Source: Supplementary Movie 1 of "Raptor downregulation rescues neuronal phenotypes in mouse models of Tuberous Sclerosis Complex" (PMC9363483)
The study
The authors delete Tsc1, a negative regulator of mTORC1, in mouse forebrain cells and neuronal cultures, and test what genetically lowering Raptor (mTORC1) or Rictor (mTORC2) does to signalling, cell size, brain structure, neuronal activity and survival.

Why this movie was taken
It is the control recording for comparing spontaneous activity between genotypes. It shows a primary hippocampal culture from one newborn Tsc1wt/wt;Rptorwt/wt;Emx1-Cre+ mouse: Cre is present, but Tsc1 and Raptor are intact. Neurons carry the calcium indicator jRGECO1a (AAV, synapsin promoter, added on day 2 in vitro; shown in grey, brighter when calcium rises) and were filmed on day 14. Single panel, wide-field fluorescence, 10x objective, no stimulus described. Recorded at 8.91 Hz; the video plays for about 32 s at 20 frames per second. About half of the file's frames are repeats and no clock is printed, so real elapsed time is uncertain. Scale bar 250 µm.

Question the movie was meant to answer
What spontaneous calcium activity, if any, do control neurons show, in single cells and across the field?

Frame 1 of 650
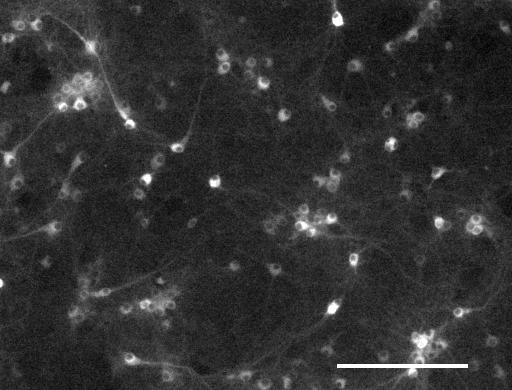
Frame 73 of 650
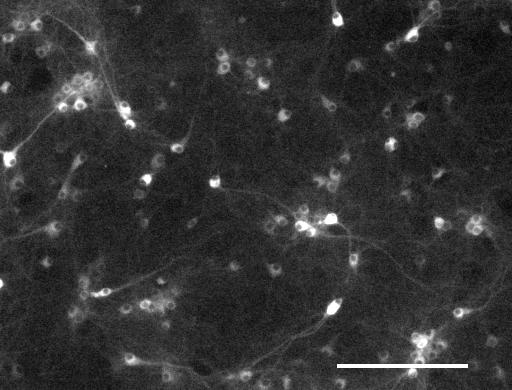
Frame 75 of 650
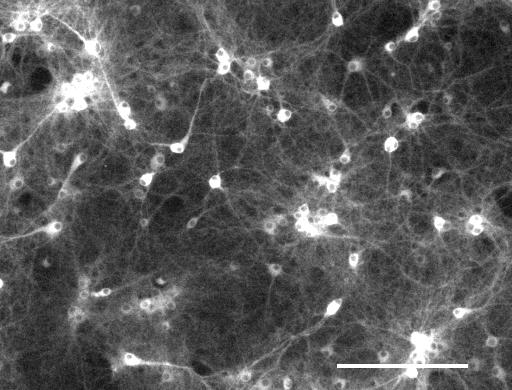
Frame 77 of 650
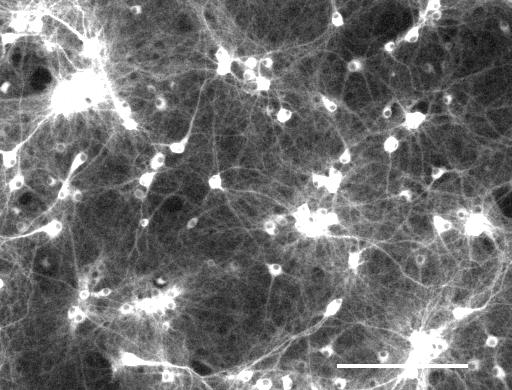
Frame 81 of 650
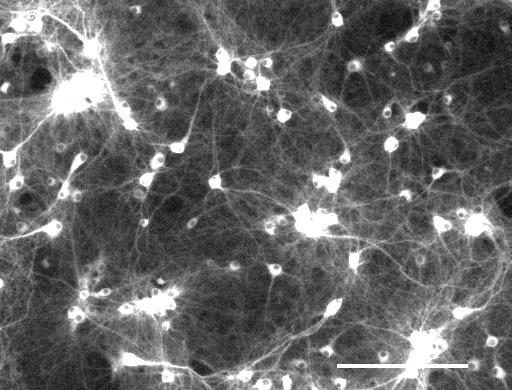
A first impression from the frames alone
Seconds of firing in neurons whose processes reach the upper-left clump do not recruit it. Seen: by frames 19-38 the left-edge neuron's thick process lights up across the clump, and a thin horizontal process appears between the clump and the active upper cell of the pair. The clump somata stay dim rings until they surge at frame 75. Inference: sustained firing next to a clump that can burst fully suggests these processes are inhibitory, form weak synapses there, or only pass over it. If inhibitory, their plateau could hold the clump down and its end could favour the burst. Note 1 mentions possible interneurons but not this local mismatch.

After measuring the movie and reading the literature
Active neuron's branches cross a quiet cell clump
Before one culture-wide burst, an active neuron's branches light up as they pass over a clump of ten measured cells that stay flat, but equally quiet groups occur elsewhere in the field, so the movie cannot tell whether the branches have any effect on the clump.

The tests that would settle the meaning, cell identity, synapse staining and stimulation of one cell, cannot be run on this movie. What follows is one clump before one burst.

Seen. The left-edge neuron ramps up (soma 132 to 224 by frame 49) and its branches light up over and below the upper-left clump; the upper tandem cell ramps too. All 10 of 10 clump somata stay within 4.9 grey levels. Injected transients of 10 levels are found 96% of the time, but 5 levels only 33%, so clear firing is unlikely and weak responses are open. Drift and saturation do not explain the flatness.

One detail changes. The horizontal line follows the left-edge neuron, not the tandem cell (R2 0.86 against 0.54 and 0.65 after background subtraction). Its branches go past the clump toward the tandem cell, which ramps with it (r = 0.86).

Ordinary reading, preferred at about 70%: a process, probably a dendrite, reports its own cell's firing and need not excite cells under it. Single-neuron stimulation in similar cultures gave a link density near 5% (PMC6214252). The clump's silence is not exceptional: 25-28% of compact groups of ten cells elsewhere also show no event before the burst.

Evidence the other way. With one detector the clump has 0/10 events before the burst and 13/50 in later equal windows, when the left-edge neuron is near baseline. Re-thresholded, it is 1/10 against 11/50, or 0/10 against 9/50 with background subtracted, not significant (p 0.67 and 0.33). Far cells are not quieter before the burst, so there is no general lull. At frame 75 the four automatically detected clump cells are at 0.83-0.99 of peak against a median of 0.61 elsewhere; these peaks are clipped, their absolute rises are mixed (ranks 0.27 to 0.85), and the whole upper field is early. Silent cells touching lit processes rise slightly more than others (5.4 against 1.6), from glare or weak recruitment. Against inhibition with release, the clump mean falls slightly as the left-edge signal falls.

So inhibition is unproven but not excluded (about 11%; the full release story 8%). Weak excitation gets about 15%.

None of four other movies contains a comparable crossing, so repetition is untested. The source paper plots solo transients outside network events (Fig. 7e, Supplementary Fig. 10); Supplementary Figs. 7, 8 and 11 add no neurite analysis. The observation is real, its cause is untested, and its interest is low.

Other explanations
1. Excitatory contacts too weak to see (about 15%). For: responses under about 7 levels would often be missed. Against: no build-up; mean back to 145.0 before the burst.
2. Inhibitory neuron restraining the clump, its end favouring the burst (about 11%). For: clump event counts lower before the burst than later, though not significant; the process signal falls from about frame 49 and the burst follows at frame 75; at frame 75 the 4 automatically detected clump cells have reached 0.83-0.99 of their (clipped) peak against a median of 0.61 in 153 other cells; GABAergic activity can suppress neighbours' calcium pulses (PMC12347522); 82.9% of cultured neurons reported Cre, so up to 17% may be non-Emx1 cells or missed by the reporter virus. Against: those peak fractions are inflated because 4/4 clump cells clip; by absolute rise they rank 0.27, 0.29, 0.75 and 0.85, and the whole upper half is early (0.71 in both upper quadrants; 0.45 and 0.58 below); the clump mean falls, not rises, as the left-edge signal falls; one burst only.
3. Artefact (about 4%): headroom, drift and injection tests argue against it for most cells; glare from the bright branch probably explains the small positive changes.
4. Horizontal line owned by the tandem cell (first reader): disfavoured, but the two cells correlate at 0.86 and compartment kinetics differ.

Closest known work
PMC6214252 (opened, passages), nearest: single-neuron photostimulation with calcium imaging in bursting cultures; about 200 neurons, 2000 links, density about 5%. Same: one neuron's firing visibly drives few others. Differs: evoked, mapped. Left as new: only this one spontaneous instance with visible branches over a silent clump.
PMC9363483 (opened, passages and figures): same recordings; no neurite analysis.
PMC12347522 (opened, passages): drug-activated GABAergic cells suppress calcium pulses in innervated hippocampal neurons; nearest to the inhibitory reading.
PMC10034414 (opened, passages): excitatory cells fired postsynaptic interneurons in 11/12 pairs, interneurons never fired their targets; this goes against treating silence as neutral where contacts exist.
PMC11555060 (opened, passages): 66 stimulated neurons gave 125 indirectly responding ones.
PMC3704672 (search abstract only): burst leader neurons.

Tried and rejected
My first statement that quiet is the clump's usual state, from a coarse detector, is withdrawn: a sensitive detector finds 1-4 of 10 clump cells active in later windows without background subtraction, and 0-4 with it. Clump fall during the plateau: none. Tandem ownership of the horizontal line: worse fit. First quiet-window scan missed the known case and was replaced. The zero active fraction near neurites is biased because active somata were masked, and is not used; the 12 silent cells touching lit neurites had a higher median change (5.4) than the 130 others (1.6), which may be glare or weak recruitment. Automatic detection found only 4 clump cells, so the ten ROIs are hand-placed. Field brightness may shift in late windows; background subtraction lowered but did not remove the later events.

